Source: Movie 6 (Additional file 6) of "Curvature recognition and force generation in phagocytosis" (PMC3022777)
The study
The authors feed living budded yeast to Dictyostelium discoideum cells and film how the actin system responds to the particle's shape. The yeast is a Saccharomyces cerevisiae mutant arrested in budding, so each particle has two convex lobes (mother cell and bud) joined by a concave neck.

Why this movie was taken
It tests a mutant lacking both cortexillin I and II, actin-bundling proteins that modulate the stiffness of the cell cortex. Without them, the bending stiffness of the cortex is strongly reduced. Actin is monitored; green fluorescence is overlaid on greyscale brightfield, which shows cells and yeast. The caption does not name the probe; it is probably LimEΔ-GFP, the filamentous-actin label used elsewhere in the paper. It is a single field with several cells, under a thin agarose layer. The caption gives 1 s between frames, but cells shift a lot over the 45 frames, so the real interval is uncertain. No clock is visible. Scale bar 10 µm.

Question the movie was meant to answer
In cells with a softened cortex, how is actin distributed over time around budded yeast, and what becomes of the particles?

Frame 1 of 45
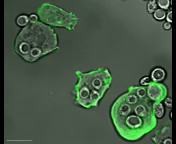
These Dictyostelium cells are professional phagocytes: on touching yeast, they normally polymerise branched actin beneath the membrane, pushing a cup around the particle until its rim closes, after which the new phagosome sheds its actin coat. A budded yeast makes this harder, because a cup that has advanced over one convex lobe meets the concave neck and must pass it, stall there, or retreat. The cortexillin-null cells test whether a softened cortex, which should bend more easily into that neck, changes the outcome.

The population is already feeding. The large cell holds about five yeast bodies, mostly without an actin rim, so these are probably older phagosomes; one carries a small actin patch. At its edge the same cell has an actin-rich shell around a rounded body, most likely a yeast lobe in an active cup, with other yeast pressed against it outside. A single frame cannot show whether that cup is advancing or which outside lobe belongs to the same particle. Filamentous actin also fills a broad, smooth band along this cell's opposite margin, either a protruding front or a rear cortex. The middle cell, with three ingested bodies, has a spiky actin cortex, whereas the cell touching a budded yeast shows only a thin actin strip under the inner lobe and no obvious cup. That cell already holds a larger and a smaller body in contact, perhaps a budded yeast taken up earlier.

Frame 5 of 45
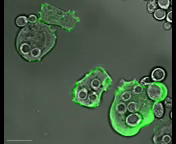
The large cell holds its actin-rich cup while starting a new protrusion elsewhere. Filamentous actin still wraps the captured body, thickest on the side away from the cell interior and weaker on the inner side. The outside yeast stay uncovered, so the cup neither advances onto them nor retreats. This may be a stall at a neck, but their connection to the captured body is unresolved.

Along the upper margin, actin builds from a small knob into a ruffled, spiky front, and the older phagosomes shift toward it by 1–2 µm while the cup-bound body stays put. The opposite, actin-rich margin draws back by about 1.5 µm and becomes indented, which marks it as a retracting rear. The actin patch on one internal phagosome is gone by frame 4; it may have disassembled, but internal actin brightens in all cells for the single frame before, probably a brief focus dip, so it could also have left the plane.

The cell touching the budded yeast becomes rounder but still shows no clear cup, so contact alone has not triggered visible engulfment here.

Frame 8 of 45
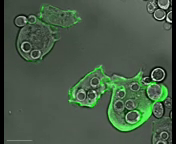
The large cell is crawling away from its rear while its older cup stays in place. Its leading margin splits into two actin-rich protrusions: one spreads until it meets the middle cell, the other sharpens into a spike beside the outside yeast, and the edge between them stays concave. The opposite margin smooths its indentation and draws in by about 2 µm behind a broad actin crescent, which strengthens the retraction reading. Cortical contraction, probably by myosin II, could drive this.

The captured body barely moves, and no actin extends over the neighbouring yeast. The actin shell on its outer side shows a first break at its upper edge by frame 8, so this cup is beginning to open there and closure is not evident.

One internal phagosome near the new front gains actin along its front-facing side. This could be renewed assembly on its membrane, or overlap with the front's actin.

At the other budded yeast, a faint actin spot strengthens at the neck while the outer lobe stays bare, so a thin cup may have covered part of the inner lobe and halted there.

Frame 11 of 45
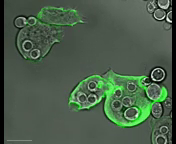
The large cell engages a second outside yeast body while its older cup opens. Its concave front fills in abruptly between frames 9 and 10, and the spike gives way to an actin-rich edge curving around the inner face of the small neighbouring lobe. Branched-actin assembly probably drives this new, still open cup. The lobe may be the bud of the larger outside yeast, but their connection is unresolved. The captured body stays put, but filamentous actin clears from about a quarter of its circumference, on the upper outer side, leaving a cap lower down: this cup is partly withdrawing or disassembling. Meanwhile the rear rounds up and draws in by nearly 2 µm.

Filamentous actin concentrates where the large and middle cells meet. The nearby internal phagosome keeps its actin through this interval, making chance overlap less likely. The middle cell pulls in its pointed corner and forms an actin-lined hollow at its far end, perhaps a macropinocytic cup.

At the other budded yeast, neck actin strengthens by half or more and the outer lobe stays bare, as expected of a cup held at the concavity. The upper cell also touches the inner lobe, so which cell supplies the lobe's thin actin is uncertain.

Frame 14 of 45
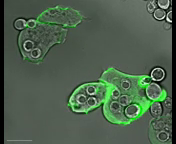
The large cell strengthens its newer cup while the older one continues to lose actin. Filamentous actin thickens around the small lobe's inner face and spreads along its upper side, consistent with continued branched assembly as the cup advances; its far side remains mostly open. On the captured body, the outer cap shortens further from its upper end over successive frames, so this cup is still disassembling or withdrawing.

The lower margin beside the older cup pulls in and straightens, while the front broadens from a point into a lobe above the middle cell. The contact keeps a thick actin band, but the adjacent phagosome now lacks a distinct cap, so I trust the renewed-assembly reading less.

The middle cell's open hollow narrows into an enclosed-looking dark space, supporting macropinocytic closure, and its internal actin patch shrinks. On the other budded yeast, neck actin strengthens again without reaching the outer lobe, consistent with a stall.

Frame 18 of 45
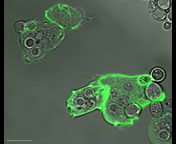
The large cell has now wrapped its newer target up to the neck. From frame 15 filamentous actin forms a nearly complete ring around the small lobe, and by frame 18 it is about as strong where the lobe meets the larger outside yeast as on the inner face; the larger yeast stays bare. Constriction at that junction supports a bud and mother, though the cup could pause there or go on.

Elsewhere the cell gives ground. The actin-rich strip outside the large yeast body at its lower margin largely vanishes by frame 15, leaving that body in a notch, apparently partly exposed. Local withdrawal could be uncovering an incompletely enclosed particle; egestion is possible, but a focus shift at the same step limits certainty. The older captured body keeps a smaller outer cap. The flattened front and dense actin at the middle-cell contact persist.

At the other budded yeast, the upper cell pulls away while its neighbour extends membrane and thin actin around the inner lobe. Neck actin peaks around frames 16–17 and the outer lobe is uncovered, so the rim still appears held there.

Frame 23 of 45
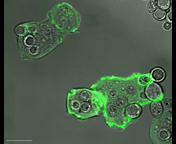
The large cell holds its newer cup at the neck: filamentous actin still rings the small lobe and becomes strongest at the junction, while the larger lobe stays bare, so this now looks like a pause. The older captured body's outer cap thins further, consistent with continued disassembly. The yeast in the lower notch becomes more exposed as the margin beside it withdraws, favouring local uncovering, though the particle has not left. Meanwhile, the broad actin crescent thins and the lower margin sharpens into an actin-rich point, so renewed protrusion now replaces simple retraction there.

At the middle-cell contact, actin spreads from a band into a fan toward the middle cell as that cell rounds up and the lower junction narrows, probably reflecting active cortical remodelling; which cell owns the fan is unclear.

At the other budded yeast, the particle sinks 1–1.5 µm inward and membrane now flanks the outer lobe. The neck keeps dense actin, weaker below, and a thin actin-lined edge follows the outer lobe's lower flank while its far face stays bare. The rim is therefore probably passing the neck behind a thin actin edge; full enclosure is unproven.

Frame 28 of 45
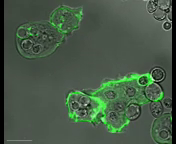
The cell beside the other budded yeast now takes its outer lobe in, strengthening my reading that the rim has passed the neck. From frame 24 filamentous actin extends from the neck along both flanks of this lobe, and it meets over the outward face by frames 27–28, as the bulging membrane merges into a rounder cell outline and the particle sinks about another 1 µm. The inner lobe's actin meanwhile breaks up, but the neck stays dense. The softened cortex evidently still allows a cup past this concavity after a long hold, although one focal plane cannot prove the phagosome has sealed.

The large cell's newer cup instead remains paused: actin on the small lobe's inner face thins by about a quarter while the junction stays dense and the larger lobe bare. Its upper front draws back by 1–2 µm, leaving wispy, probably retraction-fibre-like remnants, while the lower actin-rich protrusion advances by about as much. A pale space appears from frame 24 between the notched yeast and the cell body, but the yeast stays attached, so egestion is not shown.

At the middle-cell contact, the actin fan thins into a narrower band and the lower junction becomes ragged, suggesting partial detachment.

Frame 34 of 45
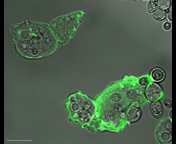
The cell with the other budded yeast now holds the particle well inside, the strongest evidence yet for complete engulfment. From about frame 30 its outer margin ruffles and extends past the swallowed lobe, which moves 1–2 µm inward. Filamentous actin encircles this lobe through frame 33 and then opens into patches at frame 34, while the neck stays bright, so disassembly of the coat has only begun and sealing remains unproven.

The large cell's newer cup stays paused: the ring on the small lobe's inner face grows thin, but junction actin remains dense. Actin assembly builds at the neighbouring margin, where a ruffle bursts out by frame 30 and spreads along the upper edge. A second ruffled, folded front broadens below. The notched yeast shifts about 1 µm outward and the pale space behind it grows into a sac, so partial release is more plausible, though it remains attached.

The middle cell rounds up as the upper cleft deepens, and a small actin ring inside it, visible in frames 29–33, collapses to a spot, probably a macropinosome losing its coat. A thin boundary now places most of the contact actin in the large cell.

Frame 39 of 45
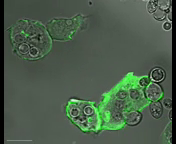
The large cell folds part of its lower ruffled front into its interior, probably by macropinocytosis. A small actin ring encloses a clear centre there by frame 36; it then enlarges into an elongated, actin-coated compartment and moves inward as the margin smooths. New assembly meanwhile draws the upper front into a point.

The newer cup now loses filamentous actin at its outer junction, which halves between frames 36 and 39 while the larger lobe stays bare, so the long pause is giving way to cup disassembly, though the rim has not clearly retreated. The notched yeast slides another 1–1.5 µm outward; the pale sac behind it rounds up into a separate vesicle about 2 µm wide, which is gone by frame 39. From frame 37 an actin patch appears on the yeast's inner side. Together these strengthen partial release, though the yeast remains attached.

In the cell with the other budded yeast, actin leaves the outer lobe by about frame 37 but persists at the neck, and the particle turns relative to nearby phagosomes. Both favour complete engulfment, with actin retained longest at the concavity.

The large and middle cells restore a smooth, continuous contact where the junction had been ragged.

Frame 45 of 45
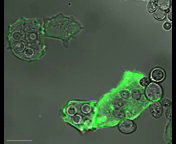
The large cell finally lets go of the yeast in its lower notch. The actin patch on the yeast's inner side grows over frames 40–43, and between frames 43 and 44 the particle jumps about 3 µm outward. The cell closes the notch with a continuous, actin-lined margin, leaving the yeast outside but touching. In other work, exocytosis of heat-killed yeast by Dictyostelium needs actin polymerisation [PMC5900056], so this may be egestion, but an incomplete cup letting go would look similar. The patch hardly moves as the yeast leaves, so pushing by it is not shown.

Its other attempts also weaken. Junction actin at the small lobe is gone by frame 42 and that lobe looks more exposed, favouring cup withdrawal, while the older captured body loses much of its remaining outer cap. The macropinosome's actin coat breaks into spots, as the upper front broadens into an actin-rich lobe.

In the cell with the other budded yeast, neck actin halves at frame 40 and vanishes at 41 while the particle stays inside, the coat shedding expected after closure. So these softened cells show uptake, prolonged stalling and release. Companion recordings whose captions name no mutation also show neck holds ending in withdrawal or uptake, so these outcomes are not peculiar to cortexillin loss.

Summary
Dictyostelium engulfs yeast by polymerising actin beneath the membrane, driving a cup over the particle. On budded yeast, the rim must pass a concave neck, and these cortexillin-null cells reached different ends. Frame numbers are given because the nominal 1 s interval is uncertain.

One cell held neck actin from about frame 8, with the outer lobe bare. Membrane flanked that lobe by frame 23; from frame 24 actin advanced along it and encircled it by frames 27–28. The outer coat cleared over frames 34–37, and neck actin vanished at frame 41 while the particle stayed inside.

The large cell began a cup on a small lobe around frames 9–11 and ringed it from frame 15. The ring on the lobe thinned from about frame 23, but actin at the junction stayed dense until frame 36 and was gone by 42. Its older cup, already present in frame 1, opened on its upper side from frame 8 and gradually lost its outer actin cap. A yeast that first looked internal was exposed in a notch from frame 15 and expelled between frames 43 and 44. This cell meanwhile shifted actin among ruffles, its neighbour contact and a probable macropinosome (frames 36–39).

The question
Partly answered. Actin was uneven around budded yeast: it was densest and most lasting at the neck (about frames 8–40 in one cell, 15–39 in the other). The distal lobe never gained actin in the cup that failed, but was fully coated in frames 28–33 in the cup that succeeded. One particle was probably fully engulfed: both lobes lay inside by frame 34, and its actin was then shed. Sealing is unproven, and in frame 45 only three yeast bodies are clear; the pale round body beside them is probably a vacuole, since similar ones come and go (frames 19–22, 31–33). Another cup stalled at a probable neck and then apparently withdrew (frames 18, 36, 42). A third yeast, not clearly budded, was released (frames 15–44). A softened cortex therefore permits passage, stalling and release. In the paper's Movie 1, whose caption names no mutation, a cup also holds neck actin, for over three minutes, and then withdraws; its Movies 3 and 4 show uptake past the neck. The outcomes are therefore not specific to the mutant, and whether their frequency changes cannot be judged here.

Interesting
1. Before the yeast's release, an actin patch formed on its inner side (from frame 37). The paper's Movie 9 shows a similar inner crescent of Arp2/3 and myosin-I before a yeast carcass is exocytosed, and exocytosis of heat-killed yeast is blocked when actin polymerisation is inhibited [PMC5900056]. The patch may therefore belong to egestion. However, it stays put as the particle leaves, and may only reseal the cortex. The release is clear; the cause is a guess. Volume imaging with a membrane marker, plus acute Arp2/3 or myosin II inhibition, could separate pushing from squeezing.

2. Neck actin outlasted actin on the swallowed lobe in both cups, the one that completed (frames 37–40) and the one that withdrew (frames 29–38). Lasting neck actin therefore does not predict the outcome; advance of actin along the distal lobe may. The concavity may delay disassembly, or may be the last place where membrane fits against the particle. I am fairly confident of the order, in two particles. Imaging actin with Arp2/3 and coronin on budded versus spherical yeast would test it.

3. The dimly labelled cell completed uptake, whereas the bright, heavily ruffling cell did not. Ruffles, macropinosomes and several cups may compete for actin, or the probe may be expressed differently and perturb the cell. Confidence is low, with two cells. A co-expressed volume marker and scoring many cells by probe level and number of cups would help.

